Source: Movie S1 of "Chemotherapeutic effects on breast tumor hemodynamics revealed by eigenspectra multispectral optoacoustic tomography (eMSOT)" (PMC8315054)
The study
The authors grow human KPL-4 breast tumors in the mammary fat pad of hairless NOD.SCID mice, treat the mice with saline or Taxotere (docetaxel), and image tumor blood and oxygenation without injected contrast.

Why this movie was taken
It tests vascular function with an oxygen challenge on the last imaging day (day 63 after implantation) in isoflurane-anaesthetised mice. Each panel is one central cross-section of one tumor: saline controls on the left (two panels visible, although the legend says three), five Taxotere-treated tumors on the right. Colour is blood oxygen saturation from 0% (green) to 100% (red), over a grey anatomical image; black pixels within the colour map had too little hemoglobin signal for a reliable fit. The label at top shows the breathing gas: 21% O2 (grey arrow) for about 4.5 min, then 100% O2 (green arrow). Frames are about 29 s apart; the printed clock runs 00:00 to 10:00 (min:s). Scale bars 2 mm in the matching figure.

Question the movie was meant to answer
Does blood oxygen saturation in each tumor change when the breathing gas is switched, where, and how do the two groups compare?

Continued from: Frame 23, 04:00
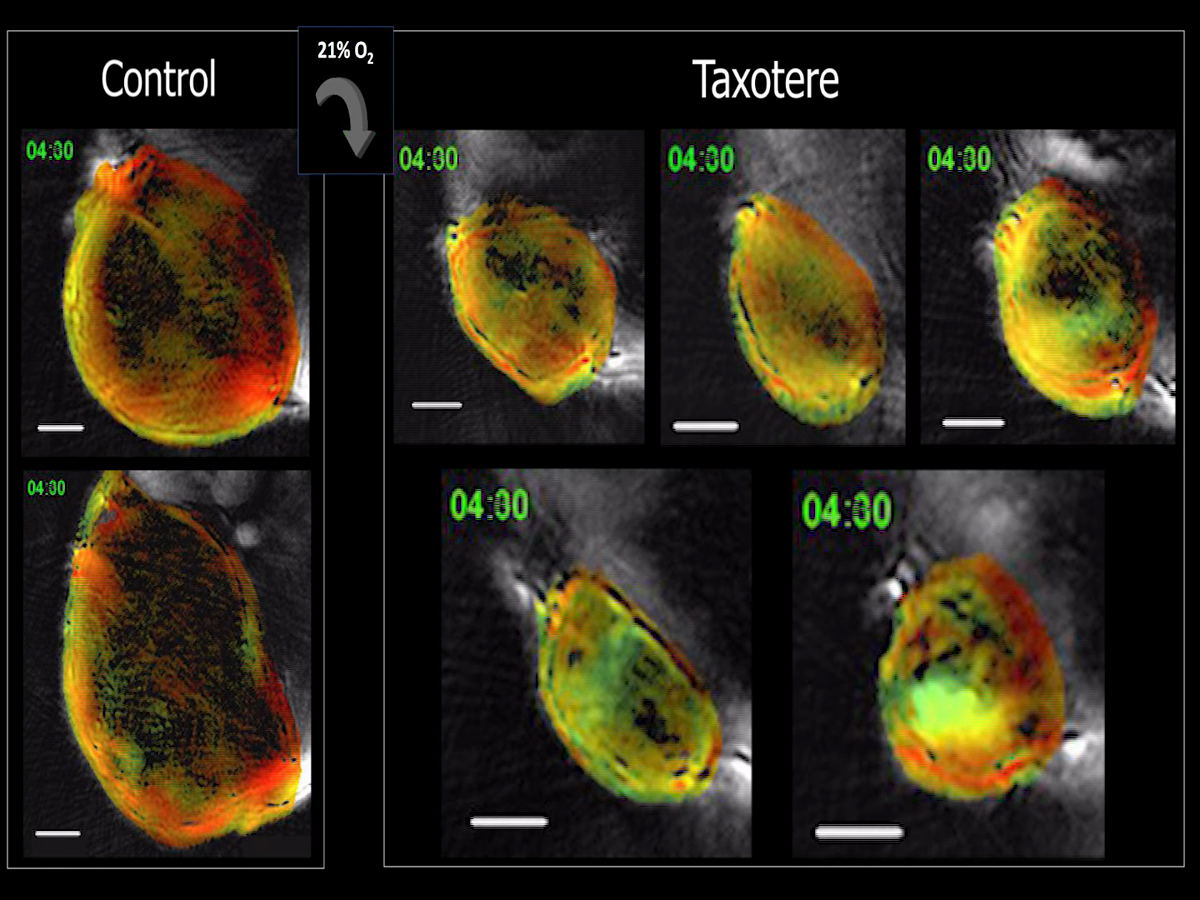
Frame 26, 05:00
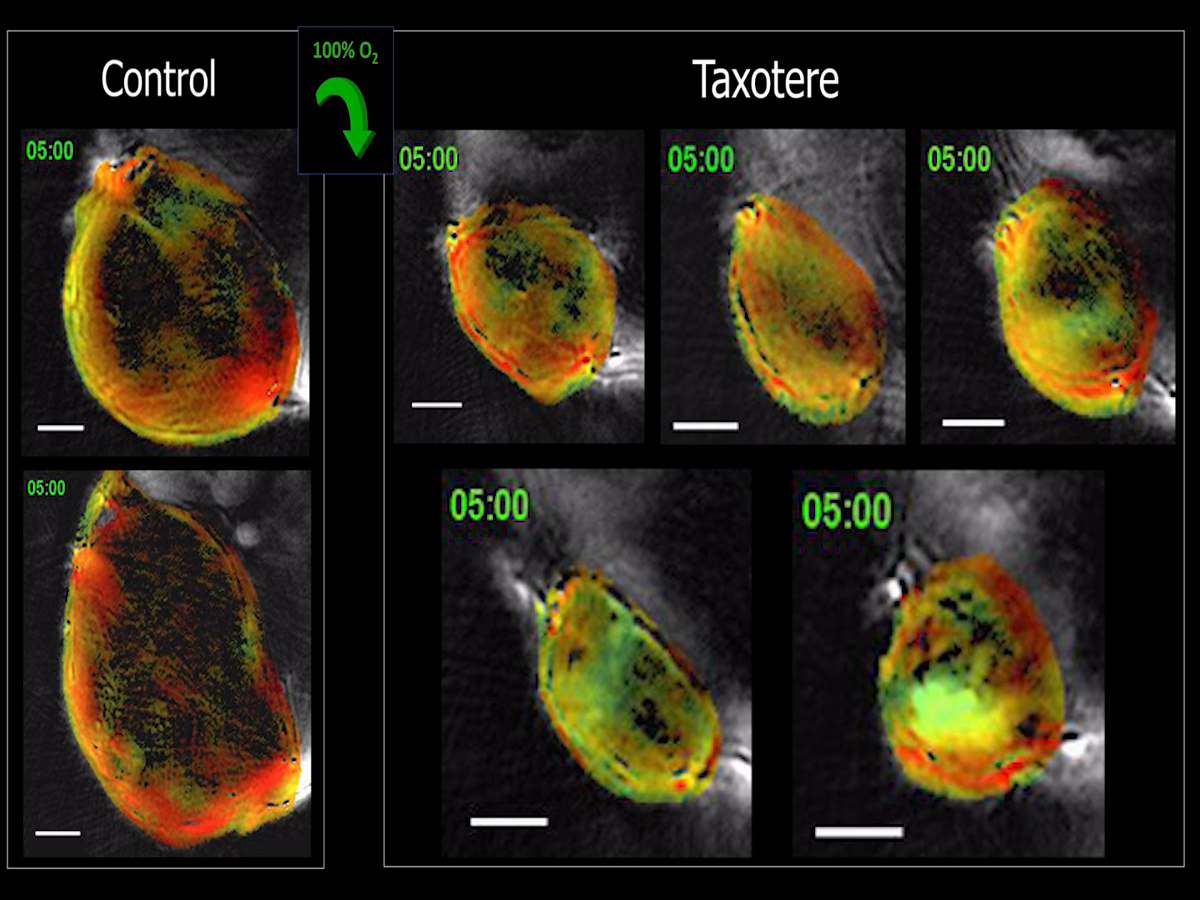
With pure oxygen now labelled, better-oxygenated blood appears along the skin-facing rims of several tumors, as expected if extra arterial oxygen first reaches perfused peripheral vessels. At 04:30 the larger control had fallen back to its air level; by 05:00 its outer rim, base and measurable core blood all rise together, and its average saturation, up about nine points on the map, exceeds anything seen on air. The first treated tumor rises as sharply along its outer rim and lower interior, by about ten points at the rim. The second and third gain less, but also pass their air range. The fourth and fifth show no clear overall gain: the fourth loses saturation along its upper margin, and the fifth's top and flank slip. The third's low-saturation patch, the fourth's core and the fifth's pocket remain poorly saturated, consistent with slow exchange or high extraction.

The smaller control diverges: its upper interior and flank lose saturation and measurable signal while its basal corner stays well oxygenated. Local flow redistribution or a spectral-fit shift could do this. One interval cannot yet establish a sustained response.

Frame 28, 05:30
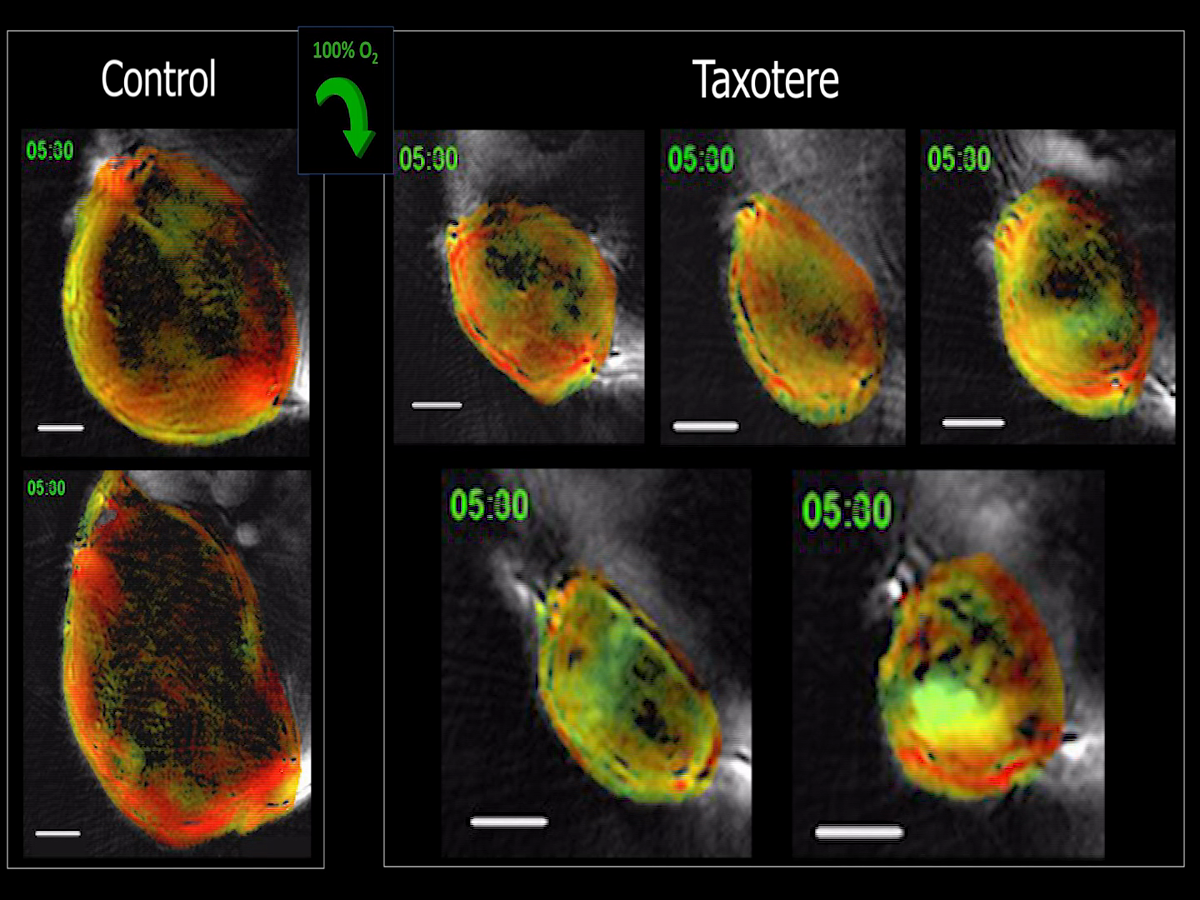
Oxygen-rich blood now returns to the part of the smaller control that had diverged, so its earlier loss looks transient. Its upper margin and flank regain saturation along with some measurable hemoglobin signal, while the basal corner stays well oxygenated. Restored inflow through that territory, now carrying more oxygen, would explain both gains, but so would recovery of a poor spectral fit, and this flank swung as much before the switch.

The larger control goes on gaining along its outer rim and base, already above its air range, so more oxygen is probably reaching the vessels that still carry flowing blood. Among treated tumors, the first gains along the body-facing flank opposite its newly oxygenated rim, and the fifth along its flank and base. The second and third roughly hold their small rise, and the fourth edges up. The fifth's pocket remains desaturated, as does the fourth's core; slow exchange or high extraction still fits both.

Because this frame interleaves 05:00 with 05:30, the changes may be understated and their timing is uncertain. The response is mainly at the rims, and strongest so far in the larger control.

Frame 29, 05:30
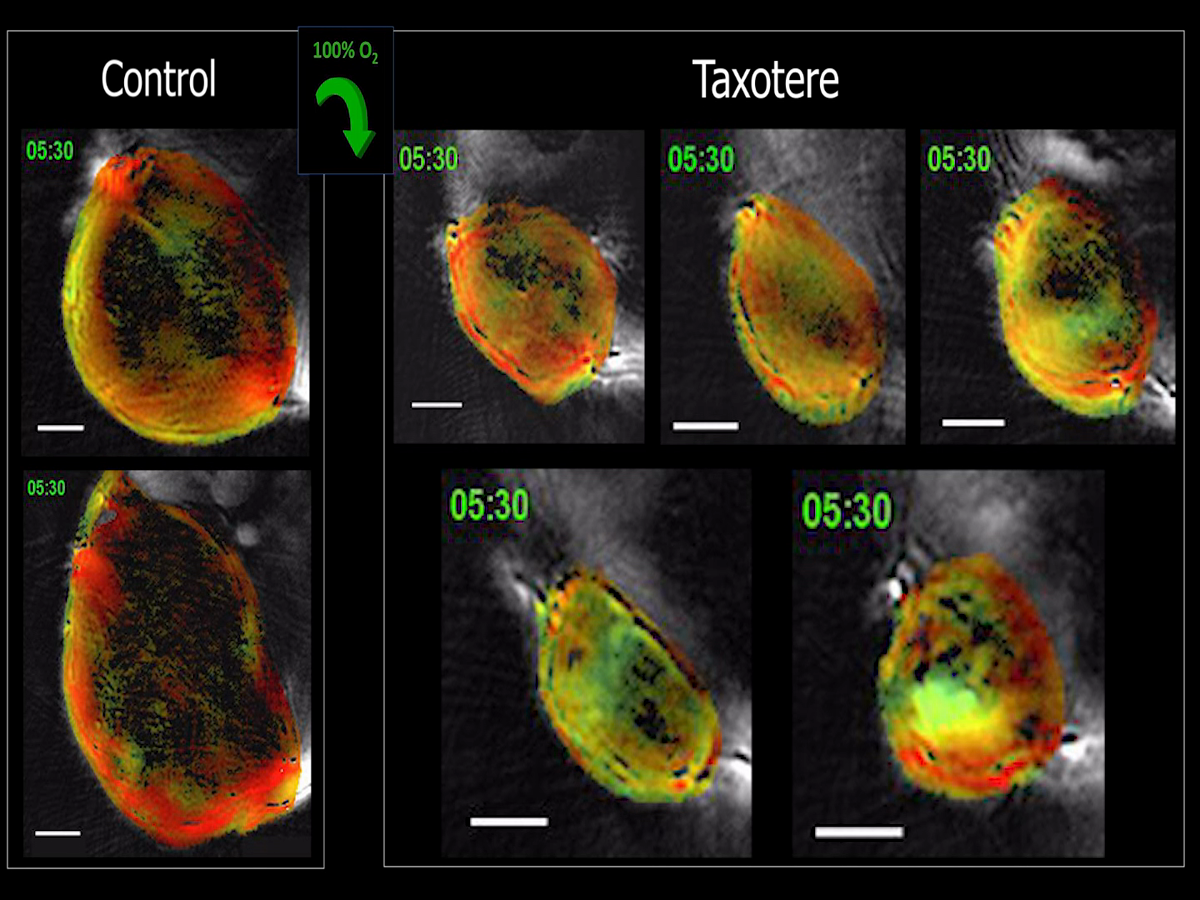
About a minute into pure oxygen, both controls carry better-oxygenated blood at their rims, but only one beyond its baseline. This cleaner view of 05:30 shows the larger control's outer rim and base well above every reading on air. In the smaller control, the recovery seen in the blended frame is confirmed: high saturation runs along the upper margin and down the flank to the basal corner. That only restores what the flank had reached on air, and its inner side still has gaps in hemoglobin signal. Its upper pole, however, begins to gain. Arterial hemoglobin is usually almost full on air, so extra oxygen probably acts mainly by dissolving in plasma and sparing hemoglobin downstream, which favours rims where blood is still flowing.

Among treated tumors, the first now has its outer rim and body-facing flank raised together, and the fifth gains along its base and flank. The second holds its small rise. The fourth's core and the fifth's pocket remain desaturated, so extra oxygen has not yet visibly changed blood there. How long any of these gains will last is still unproven.

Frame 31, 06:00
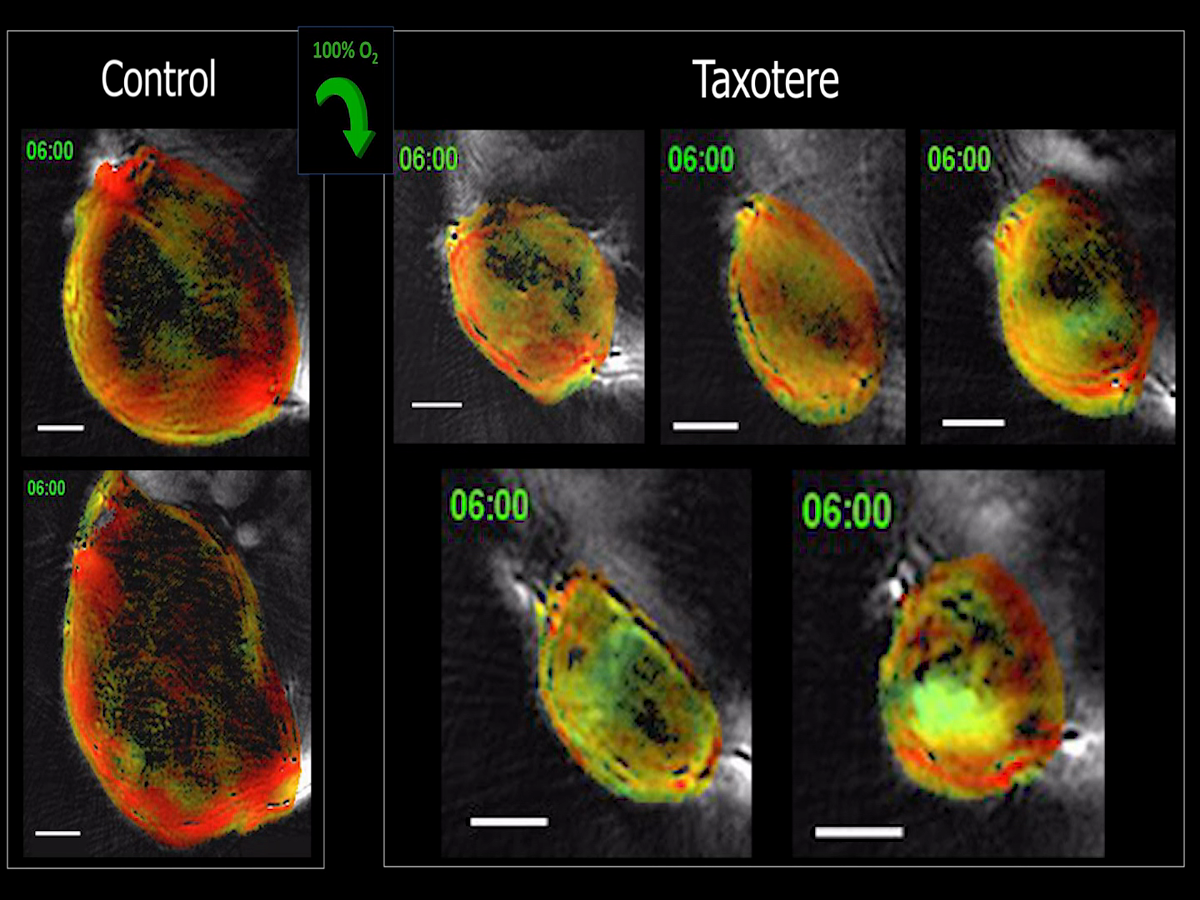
About a minute and a half into pure oxygen, the smaller control's perfused rim carries still better-oxygenated blood and, as a whole, now passes its air range. The gain no longer stays within the flank that had fluctuated on air: saturation also rises at the upper pole, along the opposite rim and across the base. A rise spreading over several vessel territories fits more oxygen arriving in arterial blood better than local redistribution does, although a broad spectral-fit shift could still mimic it. Part of its lower core moves the other way, becoming less saturated. In prostate xenografts, rim constriction and consumption were proposed to reduce oxygen delivery to the core under pure oxygen (PMC5562224); that may happen here, but this sparse signal is the least secure.

The larger control holds its raised rim and base, with slightly more low-saturation readings in its lower core. Among treated tumors, the second and fourth gain a little and the third slightly. The first loses part of its gain along its body-facing flank and the fifth slips along its flank and base. The third's low-saturation patch, the fourth's core and the fifth's pocket persist beside better-oxygenated rims, so the response remains mainly peripheral in both groups.

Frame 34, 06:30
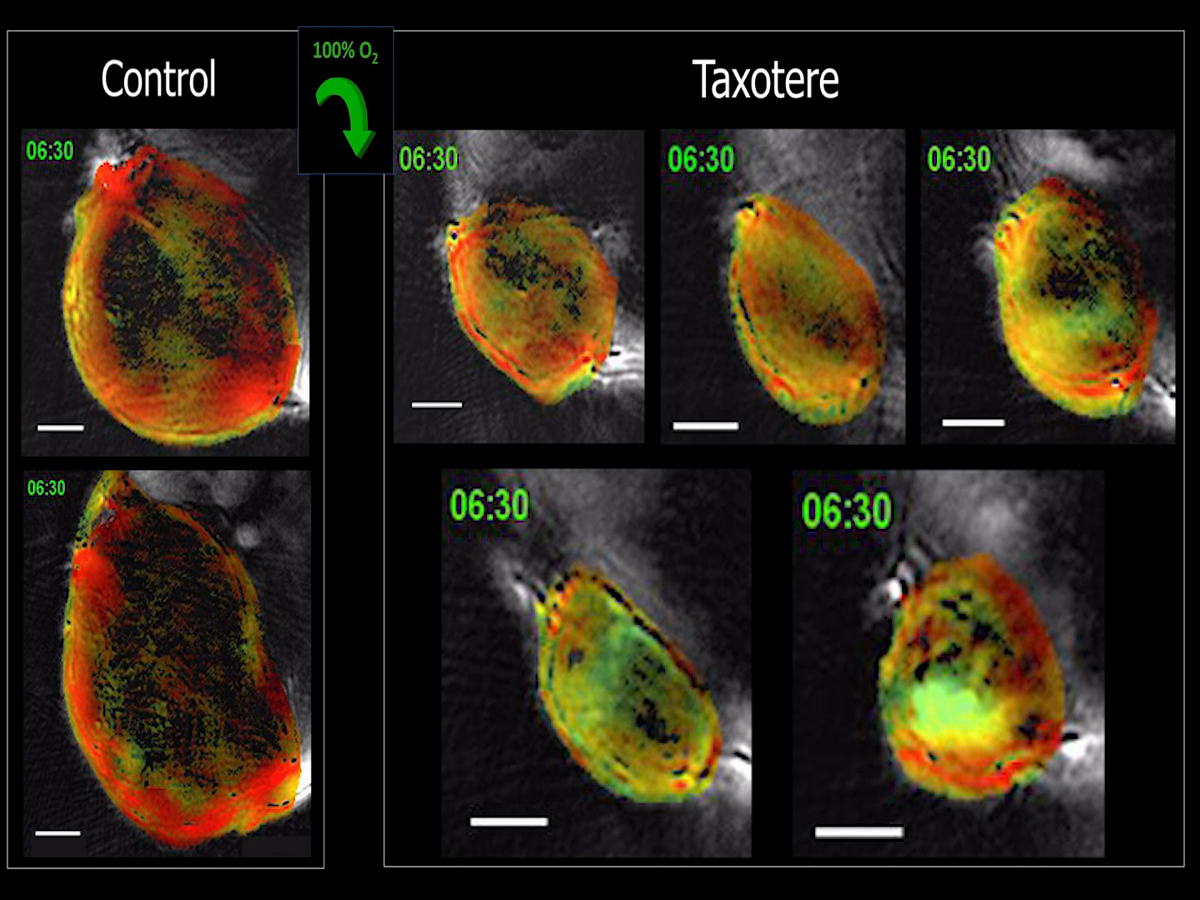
About two minutes into pure oxygen, the balance of supply and consumption has settled at a higher blood saturation in both controls, with no new territory clearly joining. The smaller control keeps its gains at the upper pole, both rims and the basal corner; only part of the base beside the low-saturation core slips a little. A gain held across several territories strengthens the case for more oxygen arriving in arterial blood, though it does not exclude a lasting change in flow. The larger control holds its raised rim and base around a hemoglobin-poor core.

Among treated tumors, the first regains saturation along its body-facing flank while its outer rim stays raised. The second reads slightly less saturated along its upper margin but remains above its air level. The fourth's desaturated core looks a little broader, within the range already seen on air. The fifth's flank recovers slightly and its pocket persists beside a well-oxygenated base. Two minutes is long compared with typical capillary transit, so the desaturated regions are probably exchanging blood slowly or consuming the extra oxygen upstream, although a depth-related bias could also keep their readings low.

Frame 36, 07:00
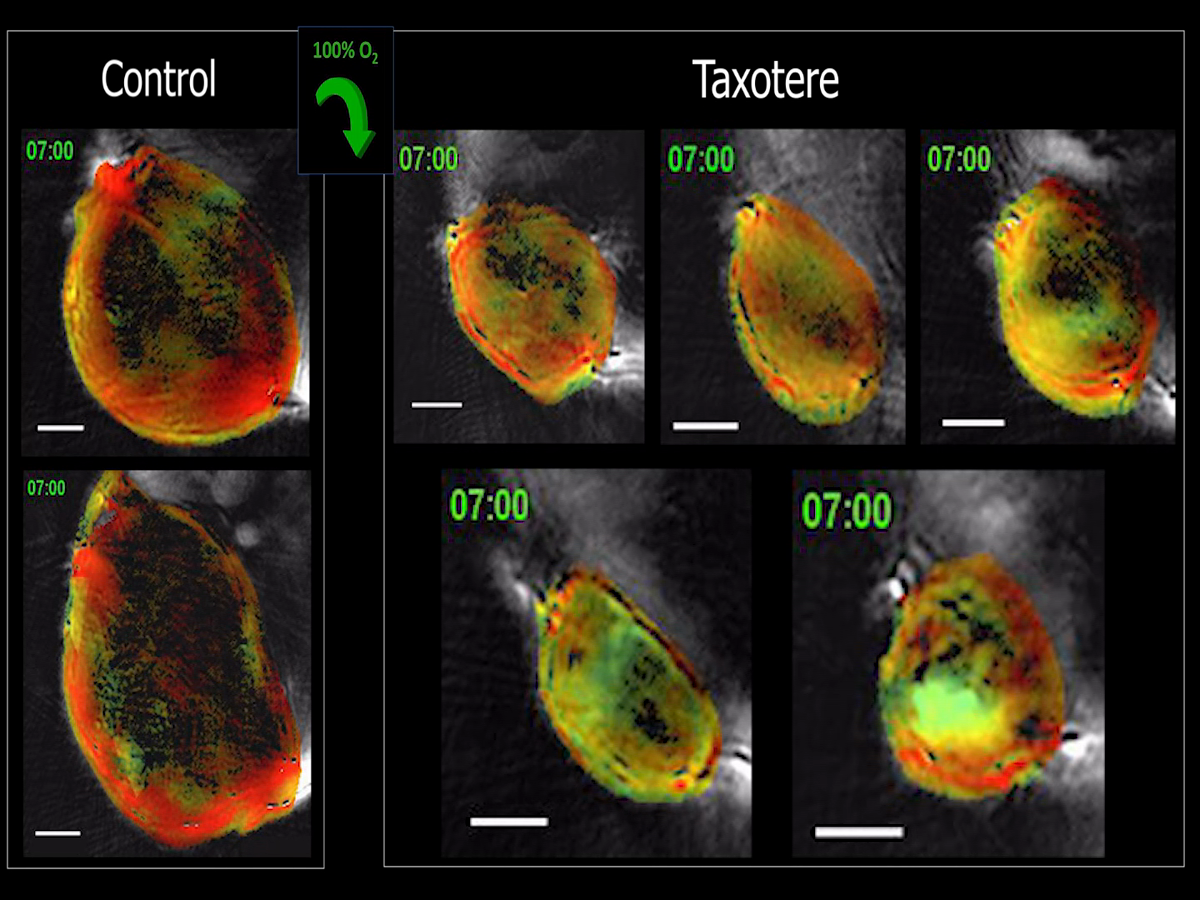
Part of the smaller control reads less oxygenated even though pure oxygen continues. Its upper margin, well oxygenated at 06:30, falls to mixed, partly low saturation, while the basal corner, upper pole and opposite rim hold, so a drop in arterial oxygen is unlikely. Flow through this body-facing territory may have slowed, so each red cell gives up more oxygen. But the margin has returned to about the same low level that it showed early on and at 03:30, and has otherwise sat near one high level. Jumping between two levels in half a minute suggests a regional spectral fit switching between solutions at least as strongly as a vessel closing.

The larger control keeps its well-oxygenated base, but low-saturation readings increase beside the lower core, and a straight-edged patch of its outer rim turns less saturated. Vessel territories rarely end in straight lines, so that patch too is probably a fitting effect. The treated tumors change little: the fourth's core and the fifth's pocket remain desaturated. The outer rims of the first three still carry better-oxygenated blood than on air, so they respond, though by less than the control rims.

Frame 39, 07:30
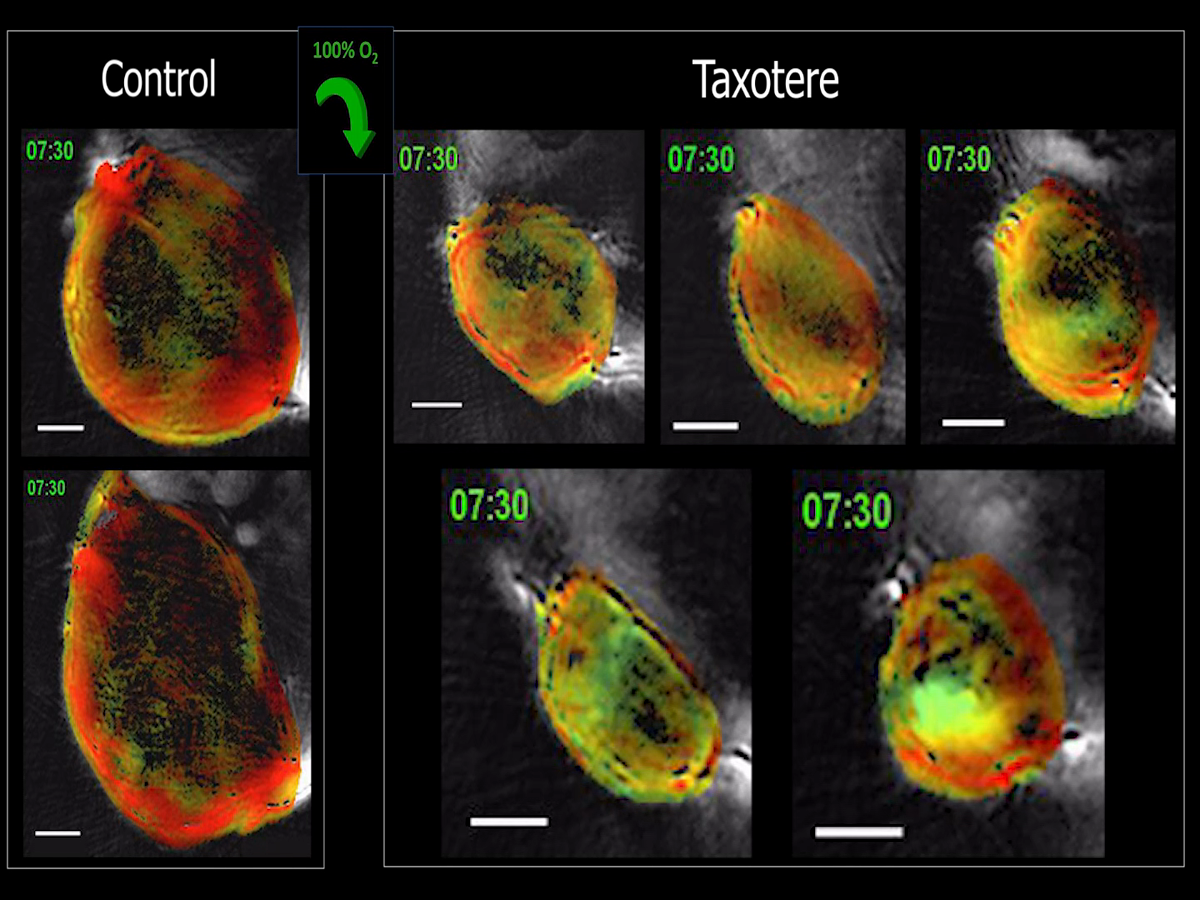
The areas that had just lost oxygenation recover about three minutes into pure oxygen. The smaller control's upper margin and adjoining flank return to high saturation, so that dip was again brief, arguing against lasting oxygen-induced constriction. The larger control's outer rim is again continuous and well oxygenated, with its straight-edged patch gone, and more of the measurable blood in its upper core reads saturated; the base was already high and stays so. With these brief dips reversed, both controls carry more oxygenated blood than at any time on air.

Among treated tumors, the first loses saturation along its body-facing flank, an area that also swung on air, while its outer rim stays above its air level. The fifth gains a little at its top and along its flank, but only to the level that flank already held on air. The adjacent pocket stays desaturated despite its strong hemoglobin signal, as expected if oxygen-rich inflow bypasses slowly exchanging or trapped blood. The second to fourth largely hold, including the fourth's desaturated core. Skin-facing rims in both groups are therefore holding their gains better than body-facing flanks.

